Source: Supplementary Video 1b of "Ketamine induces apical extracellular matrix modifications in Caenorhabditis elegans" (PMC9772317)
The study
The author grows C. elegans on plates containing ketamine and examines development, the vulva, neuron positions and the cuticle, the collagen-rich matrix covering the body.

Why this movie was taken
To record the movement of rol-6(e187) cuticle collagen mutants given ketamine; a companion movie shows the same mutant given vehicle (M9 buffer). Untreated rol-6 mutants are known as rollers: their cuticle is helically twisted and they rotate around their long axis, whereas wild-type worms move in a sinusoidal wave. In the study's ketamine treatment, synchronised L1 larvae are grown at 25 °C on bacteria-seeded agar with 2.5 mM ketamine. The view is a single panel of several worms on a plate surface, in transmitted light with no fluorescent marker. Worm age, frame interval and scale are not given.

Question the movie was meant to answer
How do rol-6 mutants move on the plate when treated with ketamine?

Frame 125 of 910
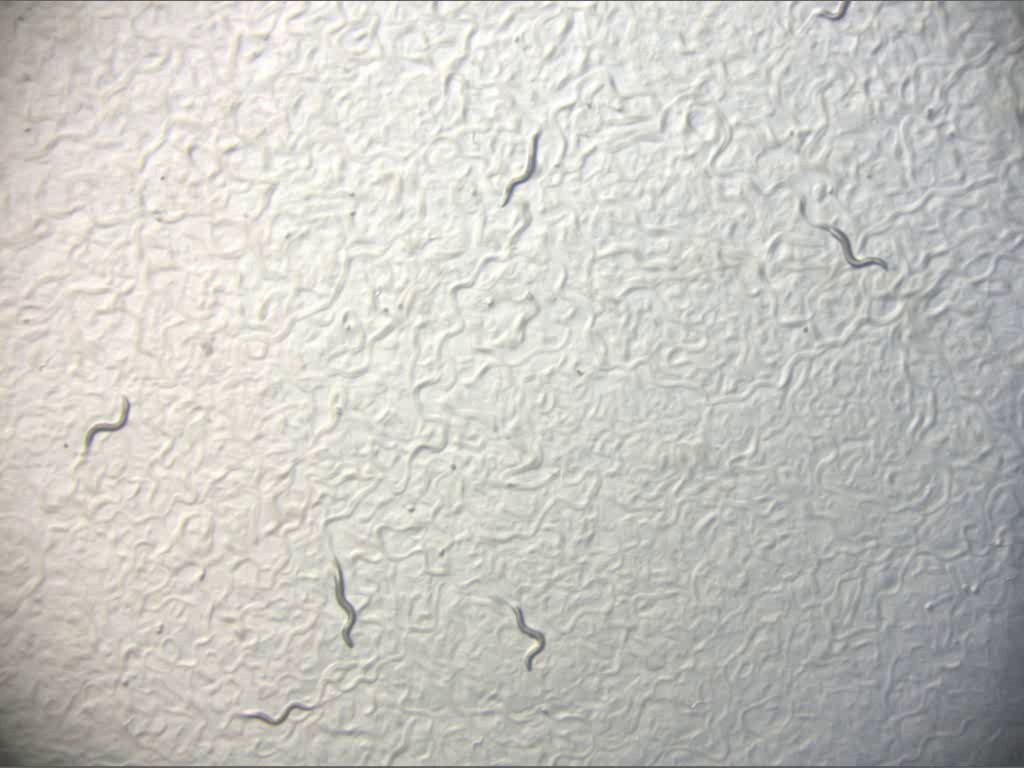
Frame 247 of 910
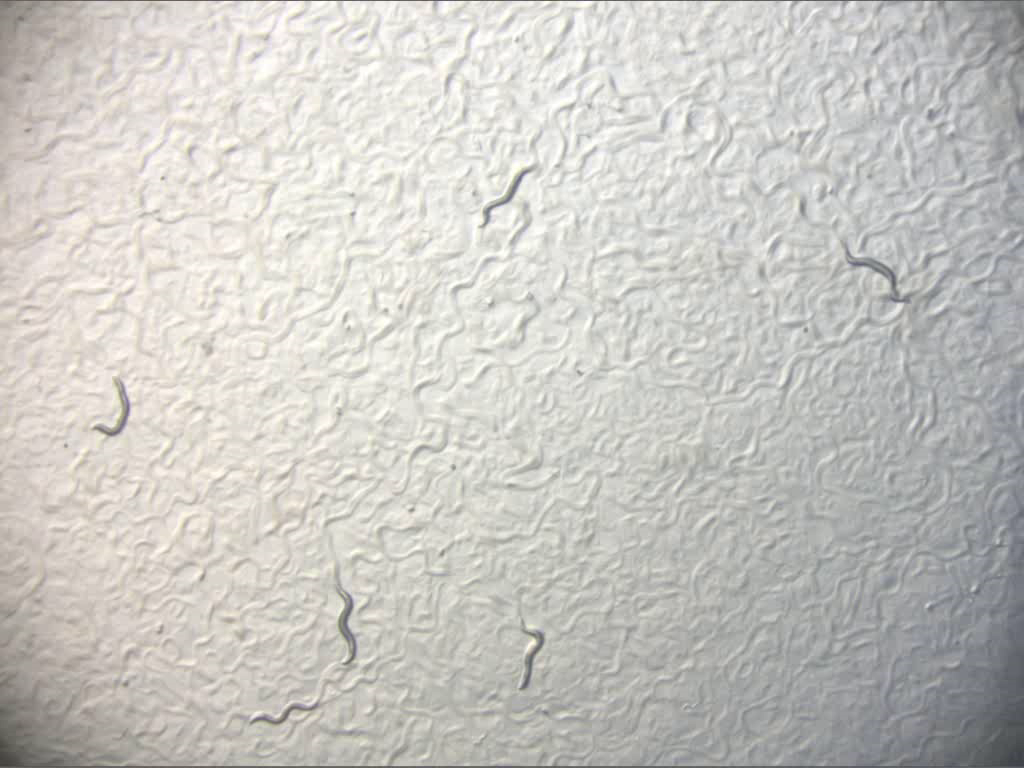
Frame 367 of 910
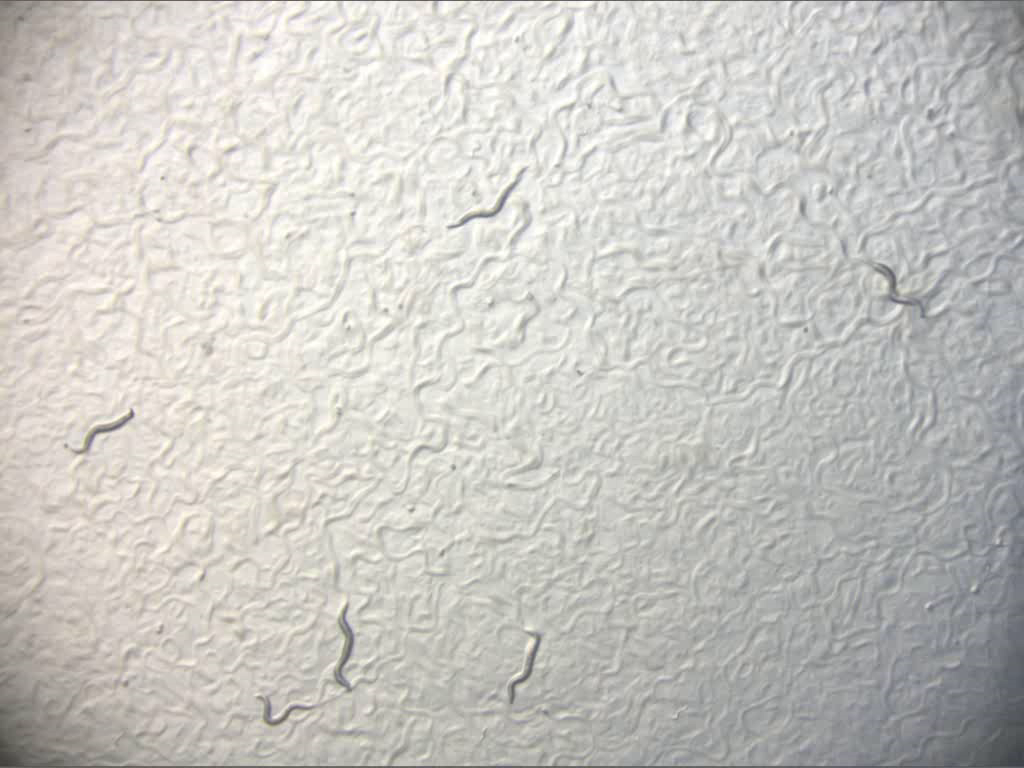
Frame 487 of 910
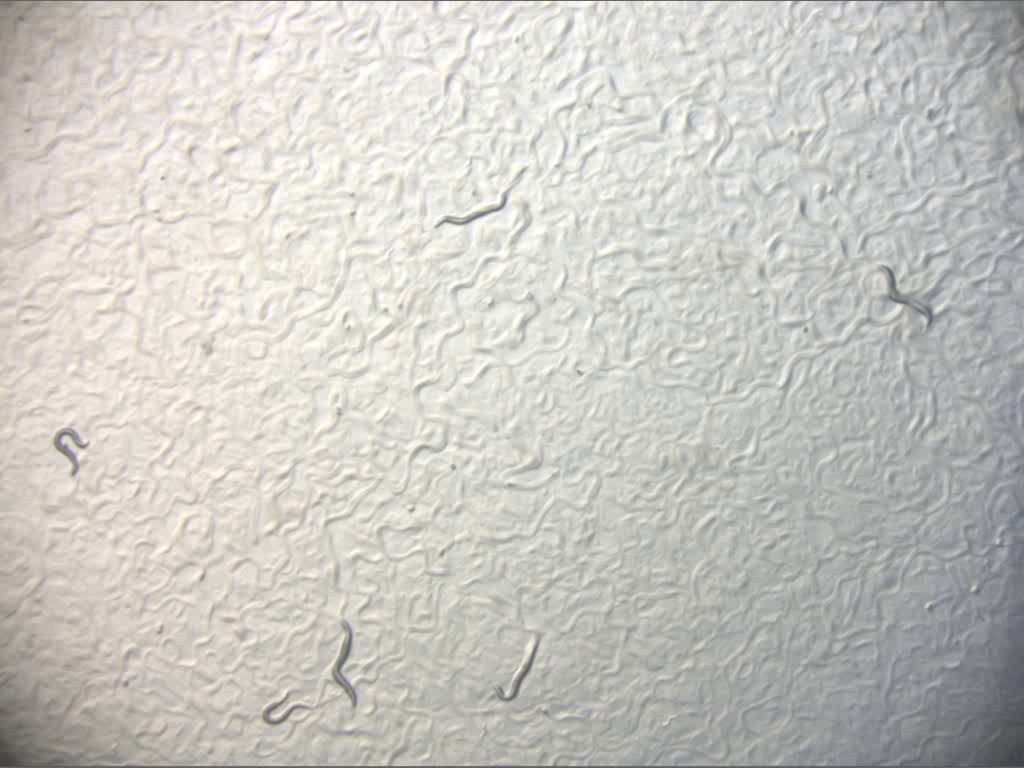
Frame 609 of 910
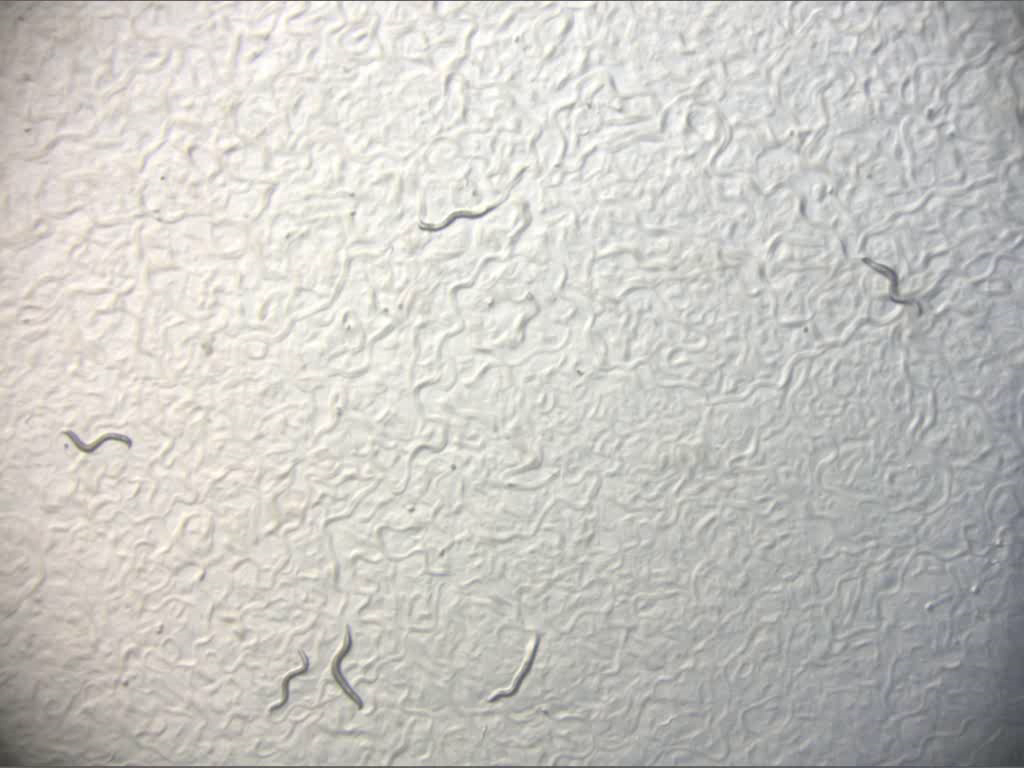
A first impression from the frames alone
The worms share a turning sense: they no longer circle, but several veer the same way. The frames show the upper central worm's heading swing by roughly a quarter turn, the lower-right worm's body axis rotate by a similar amount, the right worm hook round by about a quarter turn or more (609-857), and the left worm veer after its turn (731-857). All four turns are clockwise as filmed. Rollers are known to have a handedness fixed by their cuticle twist. I infer that ketamine may leave a weak, same-handed twist or bias, so tight circles open into wide arcs instead of vanishing. The notes treat circling as simply lost. Against this, the left worm curved the other way early (1-247), the lower central worm held nearly straight, few animals are involved, and ordinary worms can also curve persistently toward one body side.

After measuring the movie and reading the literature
Shared clockwise turning is probably chance
Six of six tracked worms in the presumed ketamine movie ended up pointing further clockwise, but untreated mutants circled clockwise (8) about as often as anticlockwise (7), so these plates show no fixed turning sense for the drug to have left behind.

The first reader saw several ketamine-treated rol-6 worms veer the same way and proposed that a weak, same-handed twist survives the drug. The key test came out against this, and two others, treated wild type and more treated animals, cannot be run from these movies.

The turning itself is partly confirmed. By the mean direction of the body, six of six scored worms ended 15 to 103 degrees clockwise of where they began; a seventh at the edge could not be scored. The chance probability is 0.031, before allowing that the feature was chosen after watching. The agreement survives removal of tracking jumps and restriction to forward movement, although one worm then turns only 3 degrees. It does not survive in the centroid path, where three turn each way; that measure is confused by reversals.

The turns are not one behaviour. Two of six bend steadily. The right worm changes direction mostly in one step after backing up, and the bottom-left worm folds its front end sharply. The left worm seems to back into a coil and leave along the same track.

The decisive comparison is the presumed vehicle movie. The idea needs rol-6 circles to share a sense. Of 15 clear circlers, eight turned clockwise and seven anticlockwise. A separate measure from the centroid path gives the same sense in all 15, and both senses can be seen by eye. Because both occur in one recording, mirroring is irrelevant. The measurement can find a shared sense: vehicle rol-9 circlers were anticlockwise in six of six. Yet both mutants are described as right-handed rollers, so handedness did not predict circling sense across these plates. Treated rol-9 worms were mixed, eight anticlockwise and four clockwise.

The simplest account is ordinary arcs and reorientations in worms whose circling is suppressed, agreeing by chance or for some unidentified reason particular to this plate. Individual residual rolling remains possible, since the paper reports 25% rollers after treatment, but none of the six completes a circle, and rotation about the long axis cannot be scored. The cause is therefore inferred, not shown.

The paper's Figs 7 and 8, Supplementary Fig 1, legends and the passages read do not give turning sense, and no searched paper gave it for these alleles. The rol-6 and rol-9 difference is a side lead only (p = 0.046, post hoc, one plate each). Movie identity rests on file order, although circling and its loss fit it.

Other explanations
(1) Residual twist giving one shared sense: about 5%. For: 6 of 6 CW by body axis. Against: vehicle rol-6 8 CW to 7 CCW; and rol-9, also called right-handed, circled CCW in 6 of 6.
(2) Residual rolling in some worms, each with its own sense: about 10%. For: the paper reports 25% rollers left in treated rol-6; 2 of 6 worms arc steadily. Against: 0 of 6 complete a circle. In treated rol-9, 1 of 12 worms clearly still circles (294 deg CCW, 110 deg per body length).
(3) A plate cue, old tracks or another plate-specific cause: about 8%. For: one plate, one sense. Against: final headings are scattered (W, WSW, SE, S, SW, N by eye).
(4) Tracking artefact: about 2%. For: the centroid measure disagrees. Against: body directions match the frames by eye, and signs survive removal of jumps.

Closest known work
Nearest: PMC9772317 (source, opened in passages). Same animals and roller suppression with 25% rollers remaining; it does not give turning sense. What is left as new is only a count of circling sense, with no supported drug effect.
PMC8733821 (opened in passages): rol-9(sc148) is a right-hand roller; no circling sense in the passages returned.
PMC7341120 (opened in passages): ancestral col-182 suppresses rol-1 rolling and partly sqt-3, scored by worm tracking; different suppressor and genes; no CW/CCW sense in the passages returned.
PMC3818405 (opened in passages): wild-type paths off food persist in direction despite convoluted local movement, with no bias relative to the set-up; off food and longer, no rollers.
PMC3391229 (abstract only): worm trajectories as sinusoidal curvature with abrupt changes.
The searches returned no paper on the circling sense of rol-6 or rol-9.

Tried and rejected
Centroid path as an independent check: confirms control circling sense (15 of 15 rol-6, 6 of 6 rol-9 vehicle), but gives 3 CW, 3 CCW in the treated movie. Forward movement only: 6 of 6 CW, one of them only -3 deg, so reversals alone do not explain the agreement. Half-movie split: 5 of 6 agree, weak first half. Mirroring: rejected as an explanation. Including weak turners, vehicle rol-6 is 9 CW, 10 CCW by midline, and 8 CW, 11 CCW with jumps removed or by centroid heading. Edge-cut tracks were dropped by hand. Coiled vehicle worms have midline jumps up to 82 deg, so their totals are approximate; their signs are not affected.

